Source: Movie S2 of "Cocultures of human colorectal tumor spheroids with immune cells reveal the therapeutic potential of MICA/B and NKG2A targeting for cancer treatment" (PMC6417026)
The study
The authors culture human colorectal tumor spheroids together with human T and NK cells, to study how immune cells interact with tumor tissue in three dimensions and how immune-modulating molecules affect this.

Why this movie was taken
It is the coculture without added IL-15, in a set with a spheroid alone and a coculture with IL-15. One spheroid of HT29 colon cancer cells (about 30,000 cells, grown for 5 days in a round-bottom, low-attachment well) is filmed with allogeneic blood mononuclear cells from a healthy donor, depleted of B cells and monocytes (standard protocol: 300,000 immune cells per well). Green is CellEvent caspase-3/7 dye, which reports active caspase-3/7; the dye is not specific to one cell type. Grey is the transmitted-light image. Single panel, Incucyte S3 live imaging, stated as one picture per hour; the file may contain repeated or blended frames. The printed clock runs from day 0, 0:00 to day 3, 0:00. Scale bar 200 µm.

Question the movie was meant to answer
With immune cells present, do the caspase-3/7 signal and the size, shape and position of the spheroid change over time, and if so, when and where?

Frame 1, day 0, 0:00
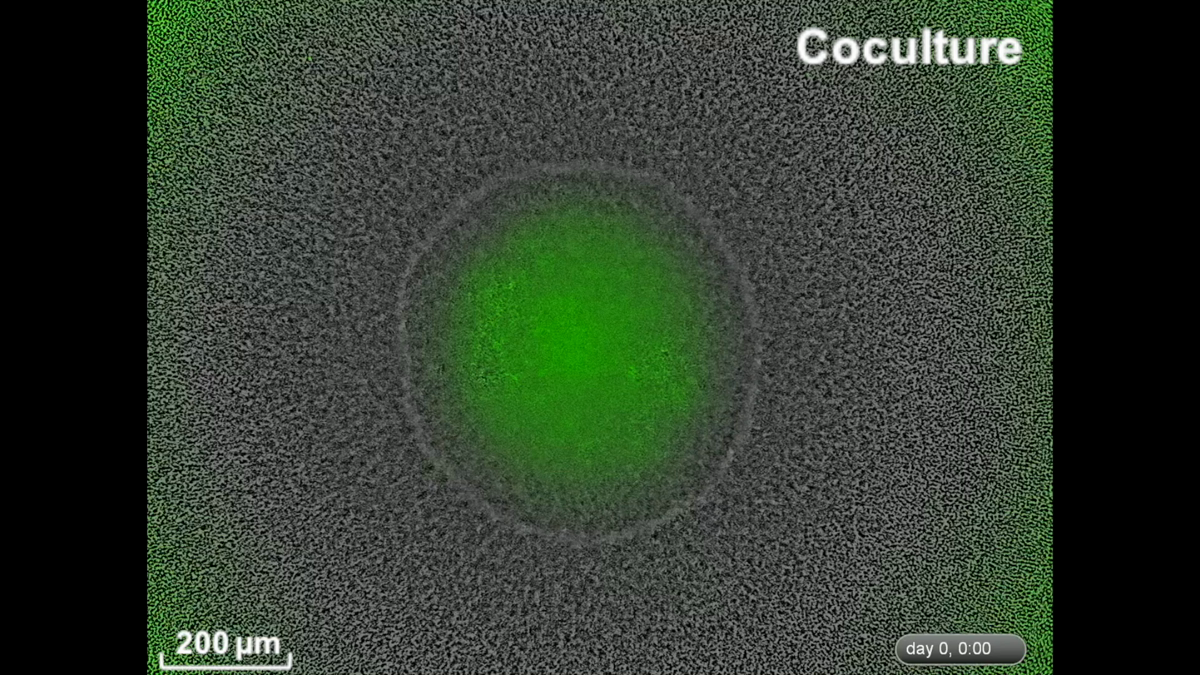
This system puts a small tumour and human lymphocytes in one well. HT29 colon cancer cells have built a compact spheroid, about 570 µm across, and donor lymphocytes, mainly T and NK cells after the depletion, have settled around it as a dense, grainy carpet. In spheroids of this size, oxygen and nutrients run short toward the middle, so outer cells proliferate while inner cells become quiescent or die; HT29 spheroids wider than 500 µm carry cleaved caspase-3 in their inner core (PMC5352092). NK cells can kill targets that lack inhibitory ligands or show stress ligands, and T cells from an unrelated donor may recognise foreign HLA. Both can deliver granzymes or death-receptor signals that activate caspase-3/7 in the tumour cells. Without added IL-15, which supports NK and CD8 T cell survival and cytotoxicity, the test is how far unboosted lymphocytes can go.

At the start the spheroid is intact, round and smooth-edged. Caspase-3/7 signal already fills its interior and fades before the rim, which fits core cell death from five days of growth rather than immune attack, though trapped dye or autofluorescence in a thick tissue could add to it. The lymphocytes show no visible clustering on the tumour. Their carpet is softer in a round zone roughly 700-850 µm wide around it, probably because the curved well bottom there lies out of focus or the cells lie deeper. The glow at the field corners is probably uneven background, so I would not read it as lymphocyte death.

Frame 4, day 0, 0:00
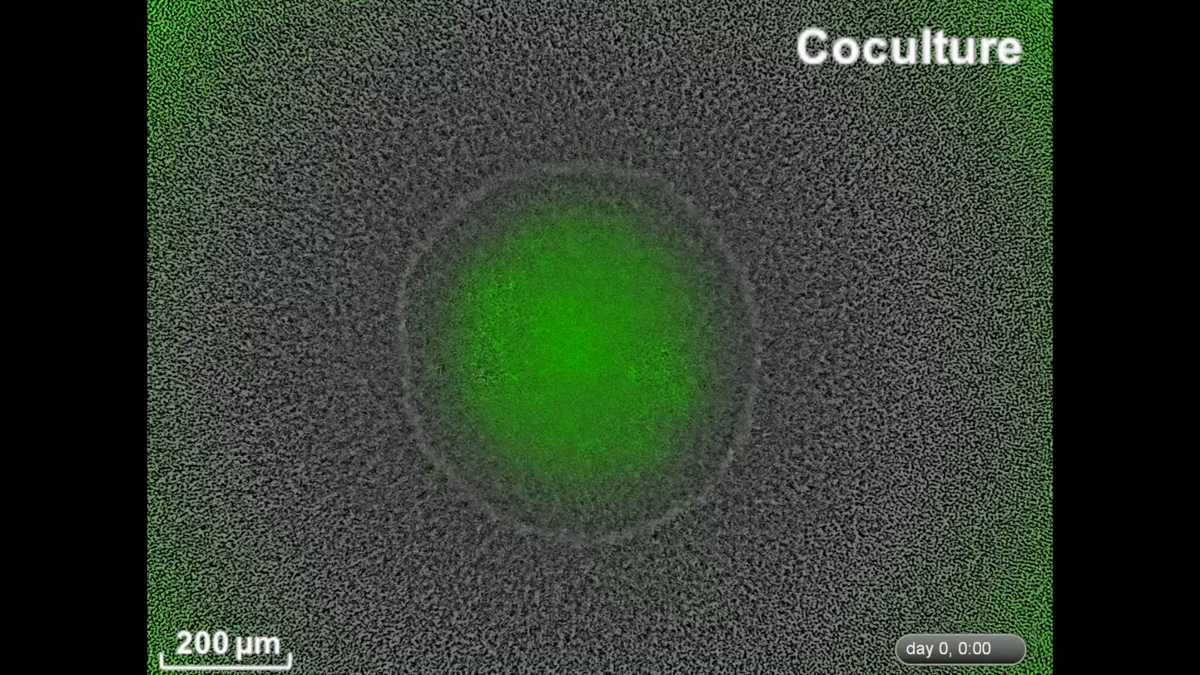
The tumour and lymphocytes have not visibly changed, and the clock still reads day 0, 0:00, so this is most likely the same hourly picture repeated. The spheroid keeps its outline, its caspase-3/7-positive interior and its dimmer rim, and even the grain of the lymphocyte carpet is the same. Living lymphocytes crawl several micrometres a minute in many settings, so a carpet this identical means that essentially no biological time has passed; it does not show that the lymphocytes are immobile or ignoring the tumour.

The frame therefore serves only as the baseline: any immune killing will have to appear as caspase-3/7 signal beyond this pre-existing interior pool, particularly in the rim where lymphocytes would first meet tumour cells, or as loss of the smooth edge.

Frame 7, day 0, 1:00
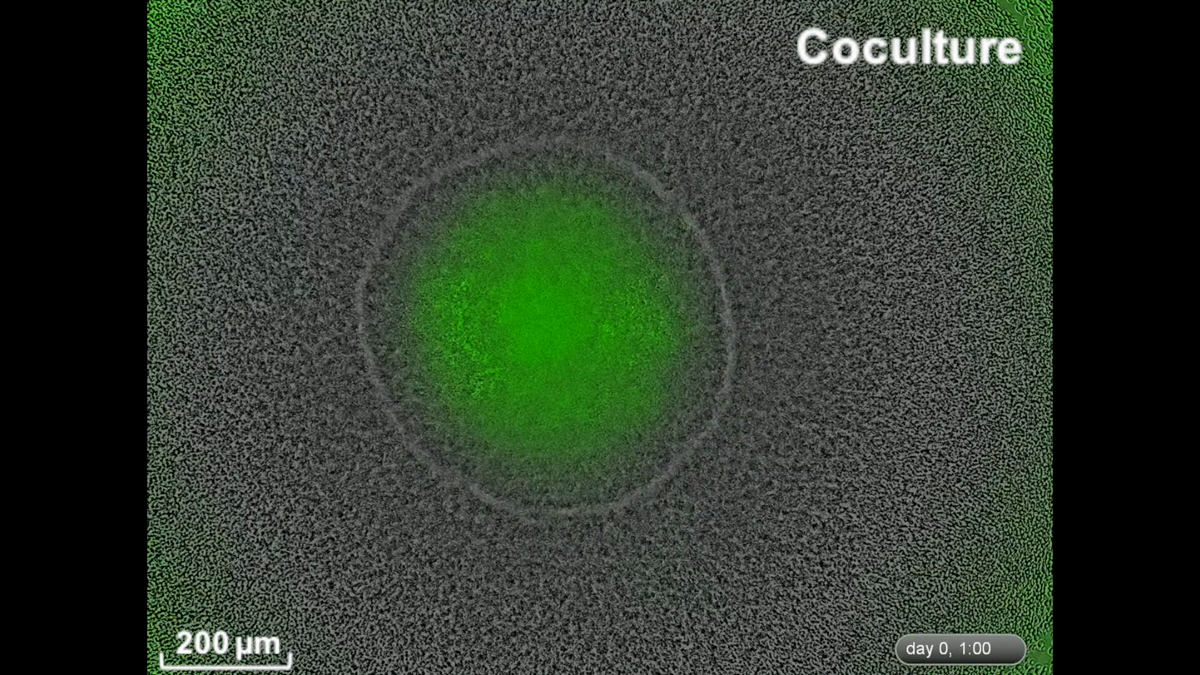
Over the first hour the tumour stays whole and shows no sign of immune damage, but it changes place. The spheroid moves about 60 µm relative to the field, with its caspase-3/7-positive interior and dimmer rim moving together. Its diameter stays near 570-590 µm and its outline looks slightly rounder, perhaps from a small tilt or rotation. HT29 cells cannot anchor to a low-attachment surface, so the spheroid probably slid or rolled in the curved well as the culture settled or the plate was handled. A repositioned picture is unlikely, because the soft round zone of the lymphocyte carpet at the well bottom does not shift with it. Lymphocyte traction is possible, but no immune cells visibly gather on one side.

The caspase-3/7 signal is slightly stronger in the centre, which one interval cannot separate from dye loading or focus. The rim has not lit up. In other systems NK cells can trigger target caspases within an hour or so of contact, but here any early killing is too sparse to show.

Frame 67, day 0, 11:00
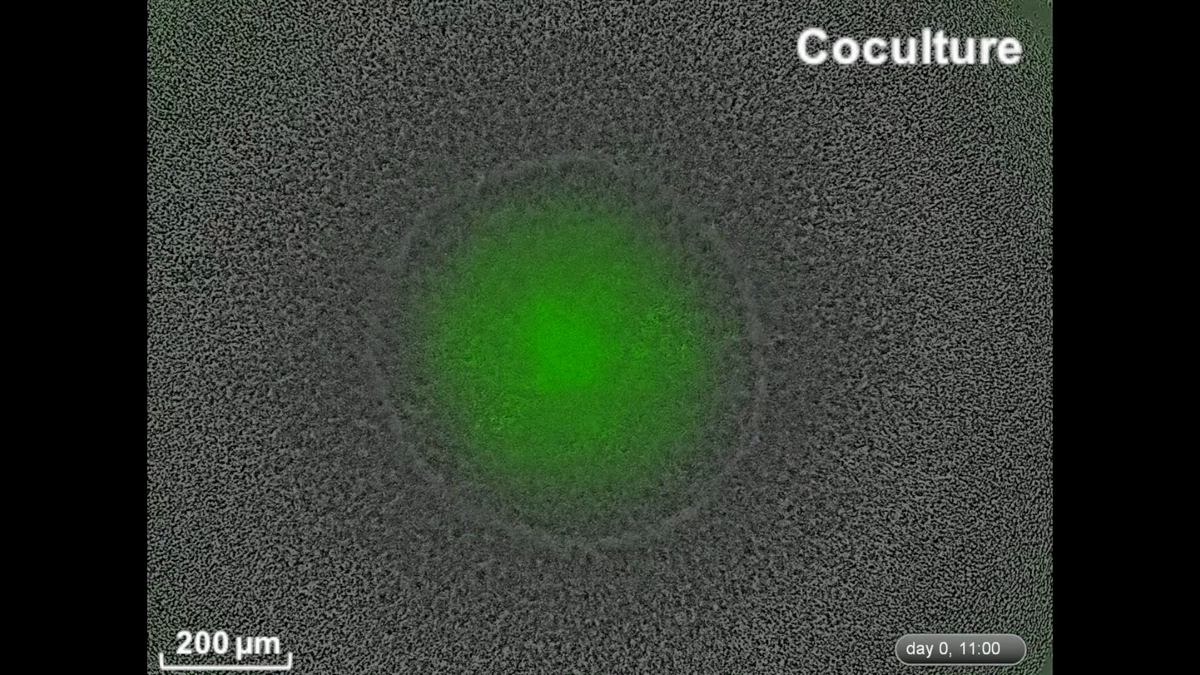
Over these ten hours the tumour survives essentially whole, with no sign of a wave of immune killing. Its rim stays low in caspase-3/7 signal, so any lymphocyte hits on the outer, best-nourished cells are too few to register. The interior signal dims around a persistent central peak. Core cells probably keep dying where oxygen and nutrients are shortest, but the glow at the field corners fades too, so part of the dimming is likely a falling dye background rather than recovery.

The spheroid's crisp border gradually becomes faint and broad. Lymphocytes may be settling against the surface, or outer tumour cells may be loosening, though a focus shift would look similar and no discrete clusters or shed cells are visible. Its diameter reaches roughly 600 µm, a few percent larger; this could be slight growth, but the blurred edge makes that uncertain. It also drifts about 50 µm, mostly gradually, as expected for an unanchored spheroid settling in a curved well.

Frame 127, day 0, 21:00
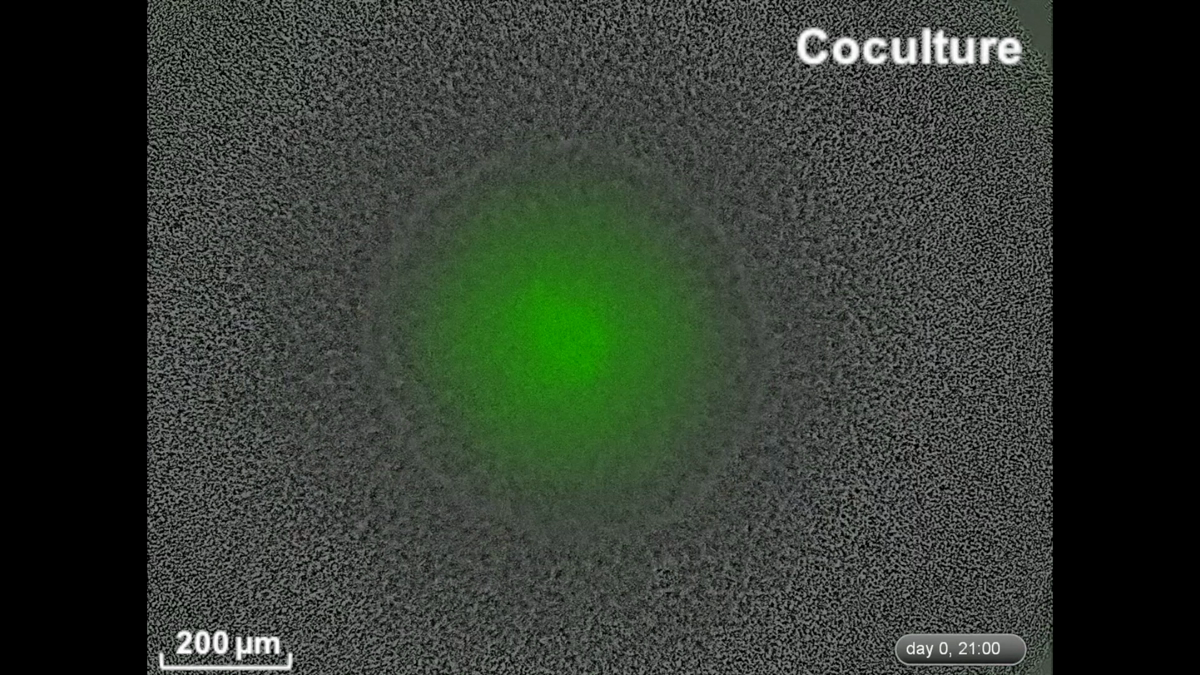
The tumour comes through most of its first day with immune cells still whole, and caspase-3/7 signal concentrates further in its core. The central peak persists while the zone around it dims gradually into a smooth slope, and the rim still shows no new signal. Nutrient- and oxygen-starved core cells are probably still dying, while cells in the middle zone that activated caspases earlier may be losing dye as they break down. The fine surface texture also disappears, however, so defocus could smooth the signal too.

The border is now barely traceable, at about 600 µm, so the slight growth suggested earlier has not clearly continued. The spheroid does not settle: it wanders back and forth by up to about 25 µm in an hour, yet ends only about 20 µm from where it began, which fits an unanchored body being jostled in the curved well. Lymphocytes or loosened tumour cells at the surface remain possible, but neither is resolved. A bare patch at one far corner of the lymphocyte carpet, already open when this interval began, stays much the same, perhaps where cells had slid or crawled down the well. Resting T cells typically need days to expand against foreign HLA, so weak killing this early is unsurprising.

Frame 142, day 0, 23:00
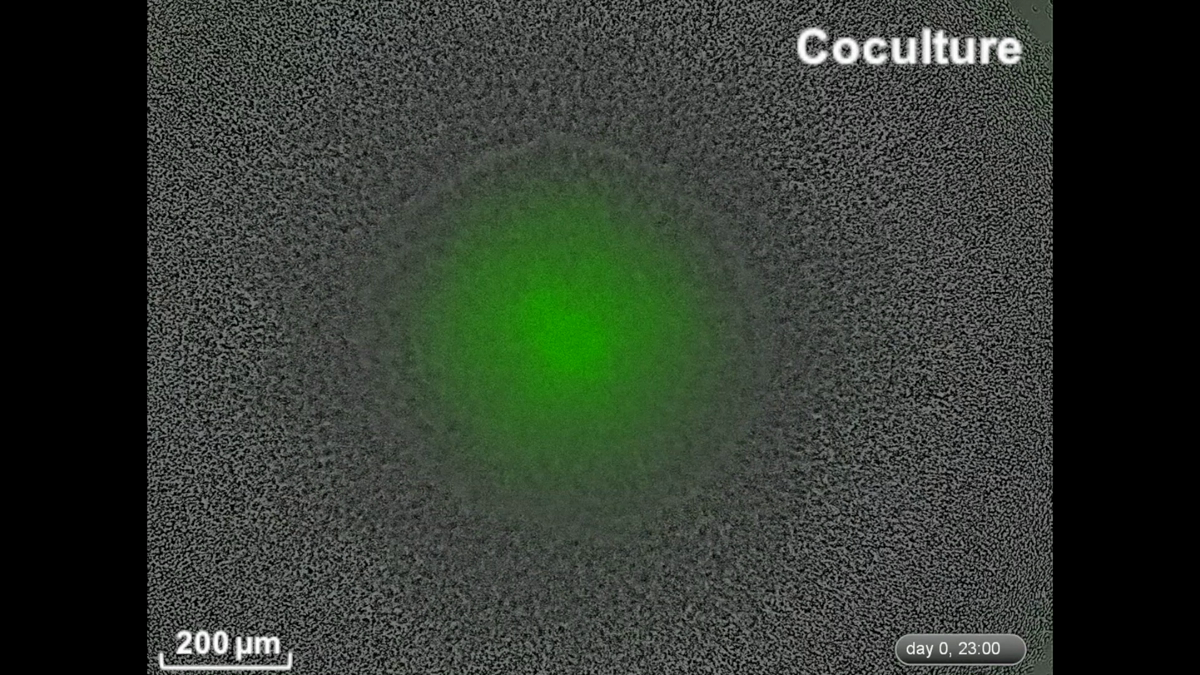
The tumour holds steady over these two hours. The spheroid stays near 600 µm across, its caspase-3/7 signal still peaks in the core and slopes away to a dim rim, and its small shifts partly reverse, so they are no directed movement. The core is therefore not visibly spreading outward, and lymphocytes have not started a detectable wave of killing at the surface. Sparse hits could still be lost in the thick, softly focused tissue.

Part of the upper border is a little easier to trace again. This slightly favours focus over progressive shedding of tumour cells as the reason it had faded, though lymphocytes collecting against the surface are not excluded. The carpet shows no discrete clusters, which activated T cells often form as they proliferate. With no added IL-15, the lymphocytes are probably still mostly resting, but their activation state cannot be read here.

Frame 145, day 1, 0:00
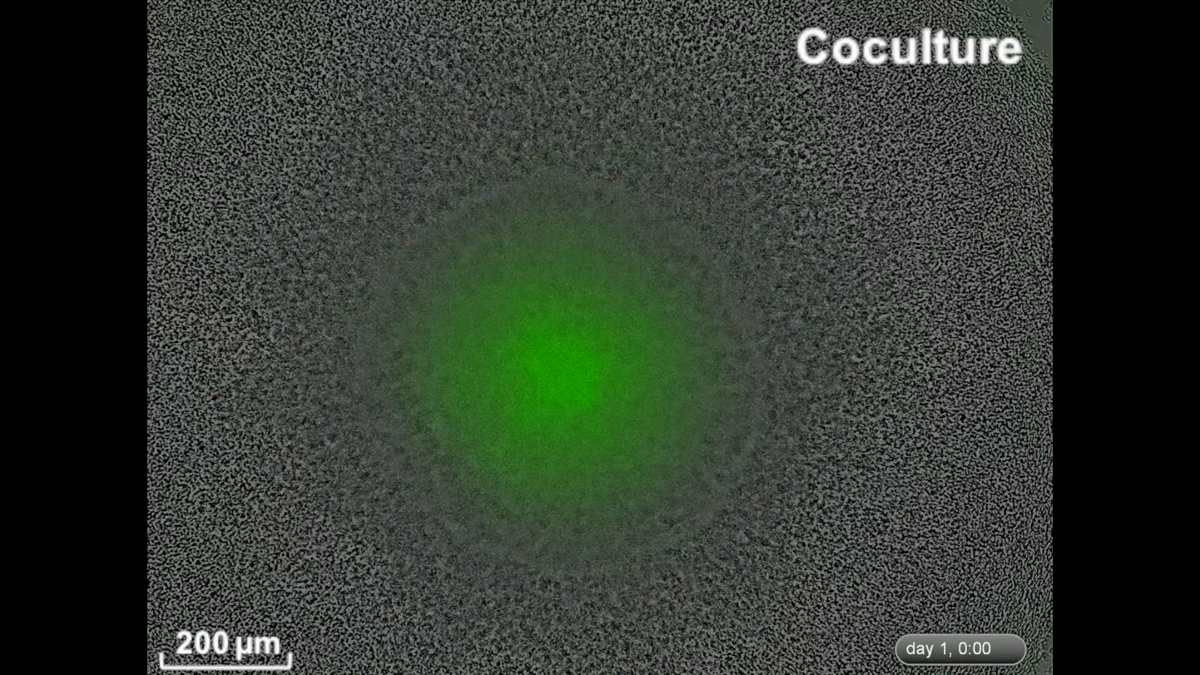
The tumour suddenly shifts about 60 µm within one hour, still as one intact body, so it remains unanchored. The bare patch at the far edge of the lymphocyte carpet and the soft zone at the well bottom stay almost in place, so the spheroid itself moves rather than the picture. It may have turned a little as it went, but the caspase-3/7 signal around its core changes balance by only about a tenth, so rolling is weakly supported. A disturbance of the plate or medium is possible. Crawling lymphocytes pushing or pulling on it are the other candidate: the separate spheroid filmed without immune cells shifts only a few micrometres in this hour, although no lymphocyte cluster is seen acting here.

The spheroid stays near 600 µm, its core remains brightest and its outermost rim stays dim, so one day with lymphocytes lacking added IL-15 has produced no visible wave of tumour-cell death.

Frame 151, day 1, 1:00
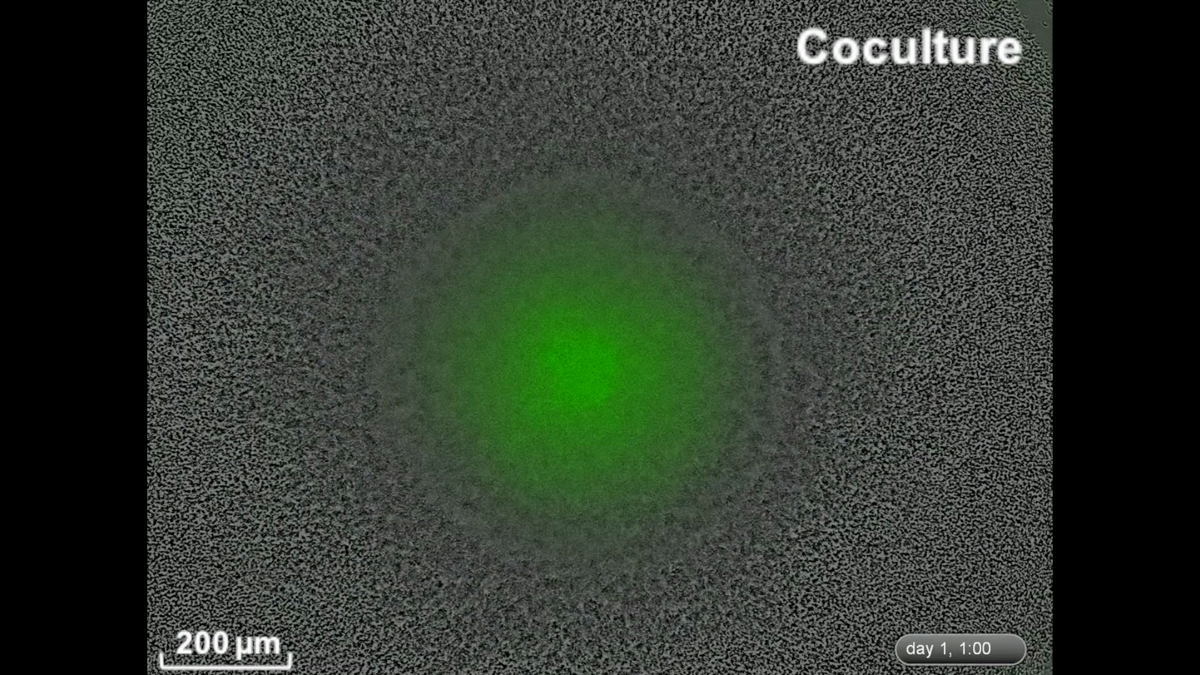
The tumour keeps moving, with no sign that lymphocytes have begun to break it up. The spheroid travels another 35 µm or so as one body, a little over half the previous hour's shift and now sideways, while the bare patch at the carpet's edge stays nearly in place, so this is again mostly its own movement. Its broader caspase-3/7 signal becomes slightly stronger on the leading side. A small rotation would explain this, because turning a lopsided dying zone changes its projection without any cell newly activating caspases; a slight focus change could contribute.

The spheroid remains near 600 µm across, its core still dominates and its outermost rim stays dim. Lymphocytes still form no resolved clusters against it. Core death from poor supply therefore remains the simplest source of the signal, though scattered killing at the surface could go undetected.

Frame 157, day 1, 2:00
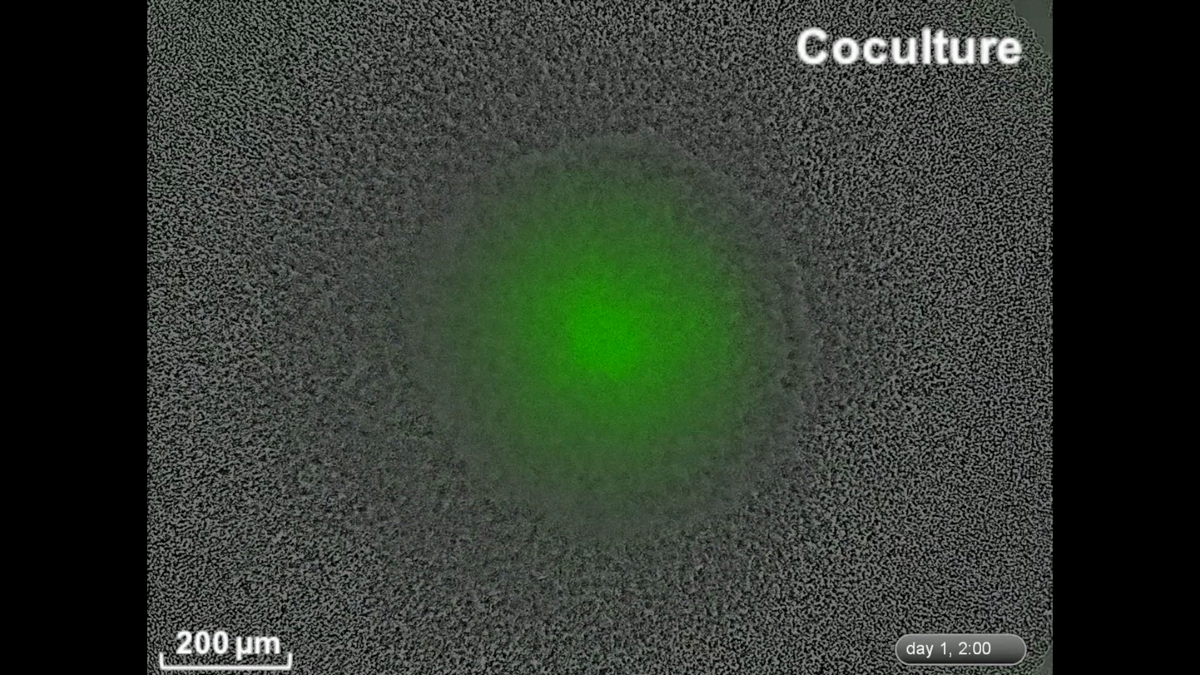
The tumour moves again and faster, so it is not coming to rest. The intact spheroid shifts about 75-80 µm in one hour, while the main bare patch in the lymphocyte carpet stays nearly in place, so the unanchored tumour is again moving within the well. Its broader caspase-3/7 signal becomes lopsided, dimmer on the trailing side and reaching further on the leading side, as expected if the spheroid also turned. Repeated nudges of the plate or medium could do this, but a third large shift in three hours also fits lymphocytes crawling under and around it; the spheroid filmed without immune cells moves only a few micrometres per hour at this time. No cluster is seen pulling.

The vacated side shows continuous lymphocyte carpet, with no trail of shed or caspase-positive tumour cells, so the outer layer probably remains cohesive. With its diameter still near 600 µm and a dim outermost rim, the tumour has changed position and probably orientation without any detectable new killing.

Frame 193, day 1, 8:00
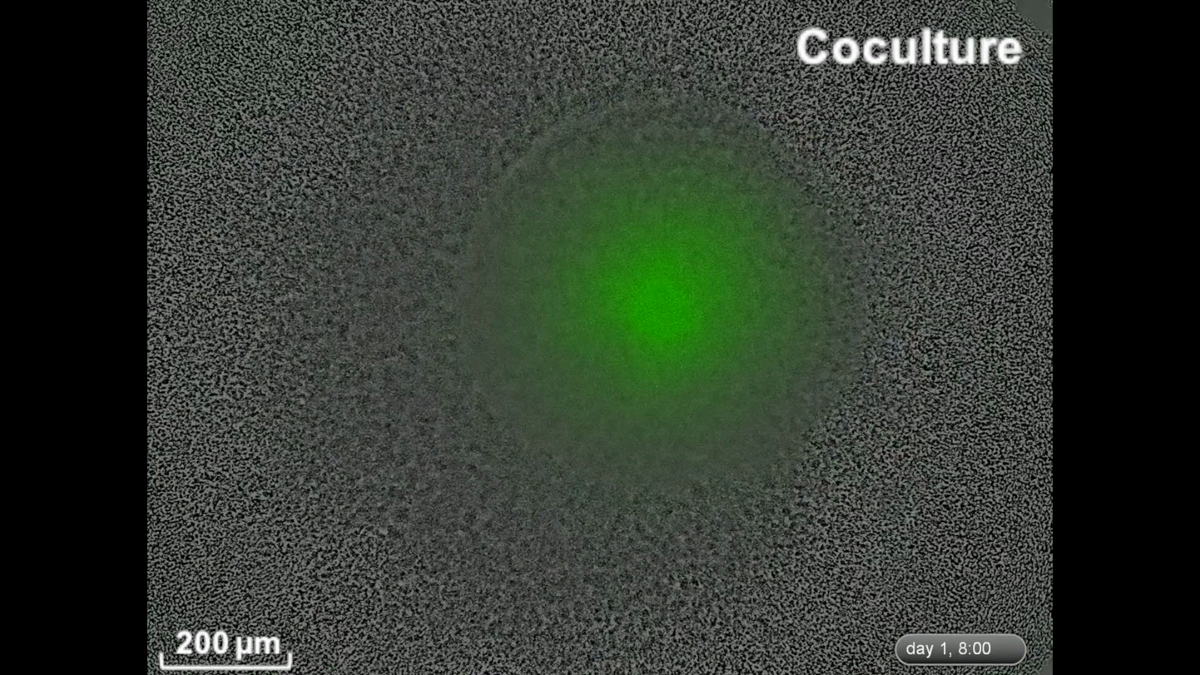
The tumour keeps moving and turning through these six hours while remaining one cohesive body. It first travels one way, then changes course, shifting roughly 20-50 µm in most hours and ending about 100 µm from where it started. The caspase-3/7 halo swings from one side of the core to another and ends dimmer on the trailing side, as rotation of a lopsided dying zone would produce. The bare patch and the soft zone of the carpet at the well bottom stay nearly in place, so the well has not moved and the tumour is leaving the middle of it.

Movement that persists for hours and carries the spheroid away from the lowest part of a round-bottom well is hard to explain by a nudge, which should let it roll back. The spheroid filmed without immune cells moves less than 10 µm per hour over the same period. Crawling lymphocytes beneath or around the unanchored spheroid are therefore the likelier motor: their carpet is completely rearranged from one hour to the next. Fluid flow remains possible and no cell is seen pushing.

The tumour's diameter stays near 600 µm, and its core remains brightest with a dim rim. Any lymphocyte contact still causes no detectable wave of killing.

